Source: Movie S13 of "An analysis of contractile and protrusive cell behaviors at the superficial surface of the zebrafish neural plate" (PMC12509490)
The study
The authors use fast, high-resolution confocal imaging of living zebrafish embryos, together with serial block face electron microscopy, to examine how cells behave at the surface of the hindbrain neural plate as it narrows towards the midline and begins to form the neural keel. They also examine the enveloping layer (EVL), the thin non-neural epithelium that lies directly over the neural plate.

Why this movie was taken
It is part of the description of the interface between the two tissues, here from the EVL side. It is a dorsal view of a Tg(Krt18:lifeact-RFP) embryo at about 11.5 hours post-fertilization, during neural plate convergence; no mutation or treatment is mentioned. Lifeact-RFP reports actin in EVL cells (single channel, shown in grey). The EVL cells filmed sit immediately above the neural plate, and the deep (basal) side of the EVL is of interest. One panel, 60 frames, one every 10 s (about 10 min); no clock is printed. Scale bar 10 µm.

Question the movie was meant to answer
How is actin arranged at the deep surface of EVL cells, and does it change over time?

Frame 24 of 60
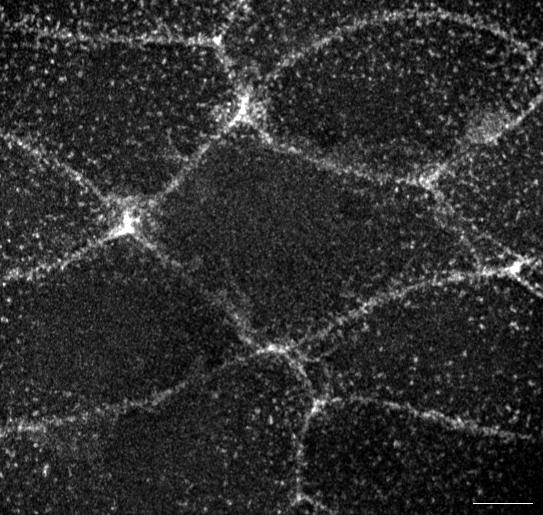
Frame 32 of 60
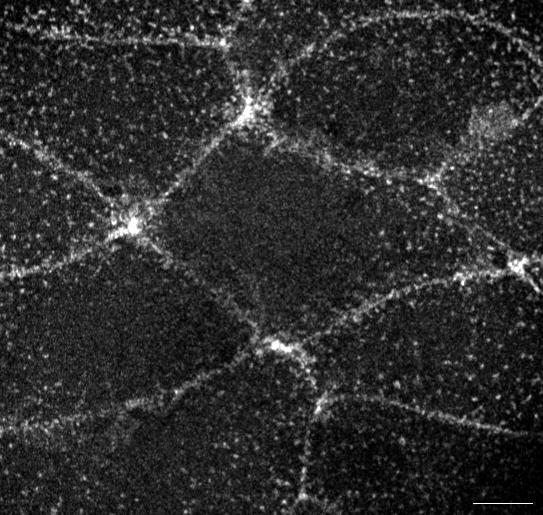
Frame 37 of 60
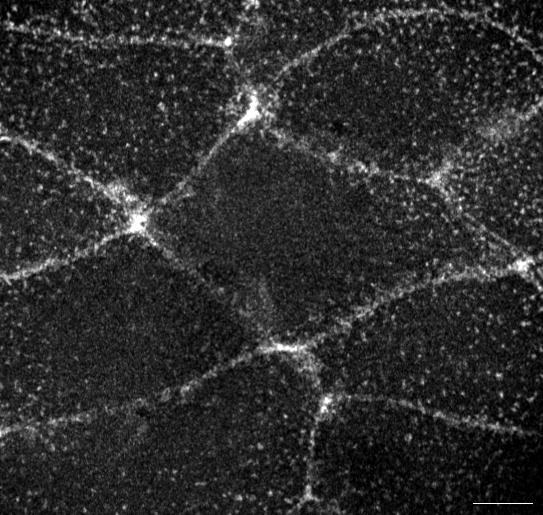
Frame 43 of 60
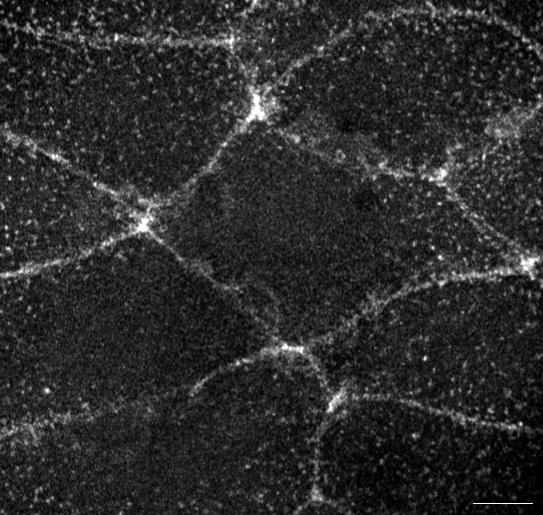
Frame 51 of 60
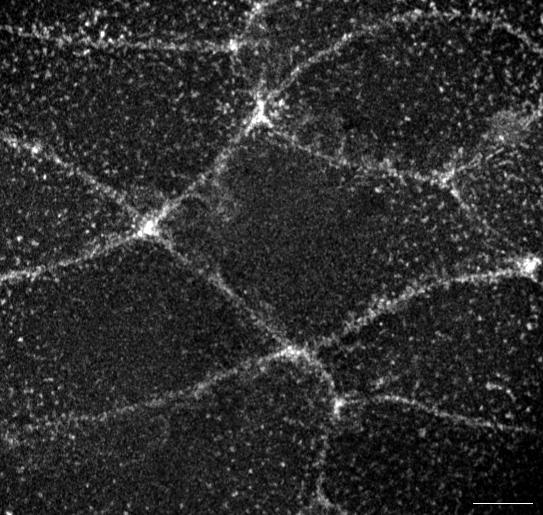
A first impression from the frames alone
An actin-poor hole stays open beside a corner, then is replaced by an abrupt local actin burst. Seen: a sharply actin-poor spot about 2-3 µm across sits against the border in frames 29-33. In frame 34 a dense patch occupies the same place. The patch is strongest around frames 34-36 and disperses by about frames 39-41, while nearby borders keep their appearance, so a field-wide focus change does not explain it. Known: blebs recruit cortical actin before retracting, and actin can also close macropinocytic cups or repair junction gaps. Inference: the empty phase of roughly 40-60 s is long for a typical bleb, so this may be repair of a small local separation, actin recruited to an internalised vesicle, or a response to a push from the unseen neural plate. It is the clearest ordered sequence in the movie, but it happens once here.

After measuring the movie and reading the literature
Dark spot by cell border, then actin burst
Once in one movie of the thin skin over a living zebrafish neural plate, a small dark spot beside a cell border lasted about a minute, then within 10 seconds a bright, larger patch of actin appeared there and faded over about a minute; the cause is untested.

The claim kept is narrow: one dark spot followed by one strong actin burst, in one movie of one embryo (1 of 143 detected dark-spot events). The tests that would name its cause (membrane, junction or fluid marker, Rho reporter, z-stack) cannot be run on this movie.

The enveloping layer is a thin sheet of cells lying on the moving neural plate. Its actin is labelled here, and the authors use the movie to show faint, changing lamellae that reach out from EVL cell borders.

Beside the corner at the left end of the central cell, a small spot next to the border becomes darker than reference cytoplasm of the same cell from frame 27 (23-35 against 41-45) and stays dark to frame 33. In frame 34, within one 10 s interval, the same place becomes about seven times brighter. The patch reaches 20 um2 at frame 36, breaks up by frame 38 and has mostly faded by frame 40, though it stays above its earlier level for some frames. It is the largest local rise in the movie by about twofold. Drift, splicing and general focus change do not account for it: other bright borders changed by a median of 0.96x while this place rose 3.9x. The first reader's observation is therefore confirmed.

Its meaning is open. The border beside the hole remains continuous before the burst, which weakens an open junction gap. Darkness below cytoplasm does not fit an ordinary bleb. A vacuole, pocket or membrane dent closed by actin is the best guess (about 40%), yet the patch is much larger than the hole core, and other dark round spots persist for minutes without a burst. Equally dark places are common in the field. Repair, retraction, depth and chance succession remain possible.

It does not clearly repeat. Two weaker cases near frames 36 and 52 lie within what random points reach, and one of them kept rising instead of fading. The alpha-catenin movie gave 0 of 110, with a reporter that does not show actin.

The source paper does not describe the event in the passages read, Figure 8 or the supplement text; Figures 1-7 were not opened. The nearest paper opened describes actin coats on fused vesicles in secretory cells; wound-evoked actin bursts are known in Xenopus epithelium, and EVL basal ruffles in zebrafish. The Rho flare paper could not be opened. I score this as one well-measured instance of a known kind of actin response, with the cause open.

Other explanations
1. Repair-type burst after a local junction or cortex breach (about 20%). For: position at the border, abrupt local actin, decay in about 1 min, spread along the border. Against: the border ridge beside the hole stays continuous in frames 28-33 (108-118 in the central segment, within its earlier range of 102-128), and the hole lies to one side. Untested: junction or leak marker.
2. Bleb or lamella that recruits actin and retracts (about 20%). For: the paper reports basal EVL lamellae from these borders, and rounded ones are visible early at this same corner. Against: by eye those are evenly faint and brighter than cytoplasm (not measured), while this spot is darker than cytoplasm. Untested: membrane marker.
3. Different structures passing through focus or entering by chance (about 15%). For: the view changes gradually to a plane rich in dots, and it is not stated whether this movie is one plane or a projection. Against: 3.9x at one spot in 10 s, median 0.96x elsewhere, no step in sharpness. Untested: z-stack.
4. Push from a neural plate cell below (about 5%). The neural plate is unlabelled, so this is untestable here.

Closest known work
Nearest opened: PMC7348895 (review, opened at passages): actin assembles on micrometre-sized vesicles after fusion, followed by compression or retrieval. Same: a fluid compartment followed by local actin. Different: secretory cells, a known membrane compartment, and an actin coat rather than a patch larger than the hole.
PMC12509490 (source, opened): same movie; EVL basal lamellae, not this sequence.
PMC2700972 (EpCAM, opened at passages): basal ruffles of EVL cells in fixed phalloidin stains, and variable vesicle-like staining; not live.
PMC10918254 (Xenopus wounding, opened at passages): wounds evoke actin bursts; cites Stephenson 2019 on Rho flares (PMC6438720), which I tried to open but is not in the open collection, so its timing was not compared.
Search abstract only: PMC4686765 (actin on fused vesicles in vivo), PMC12912265 (zebrafish yolk-cell macropinocytosis).
Left as new: only a single unlabelled instance of such a sequence in the EVL over the neural plate.

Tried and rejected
Whole-field focus change or display scaling: rejected. Spliced or repeated frames: none. Drift bringing a bright border into the spot: the rise survives registration, 3.92x. Open break of the border in this plane: no dimming of the ridge. A general rule that holes lead to bursts: rejected; 140 of 143 events end at or below 1.3x (many are ordinary noise minima or drifting texture, so this is not a count of true holes). The two weaker cases as repeats: withdrawn, since both lie within the 99th percentile of random points and one did not fade. Junction contraction caused by the burst: the corner movement is part of a shared shift. The first scan failed on a software argument and was redone.

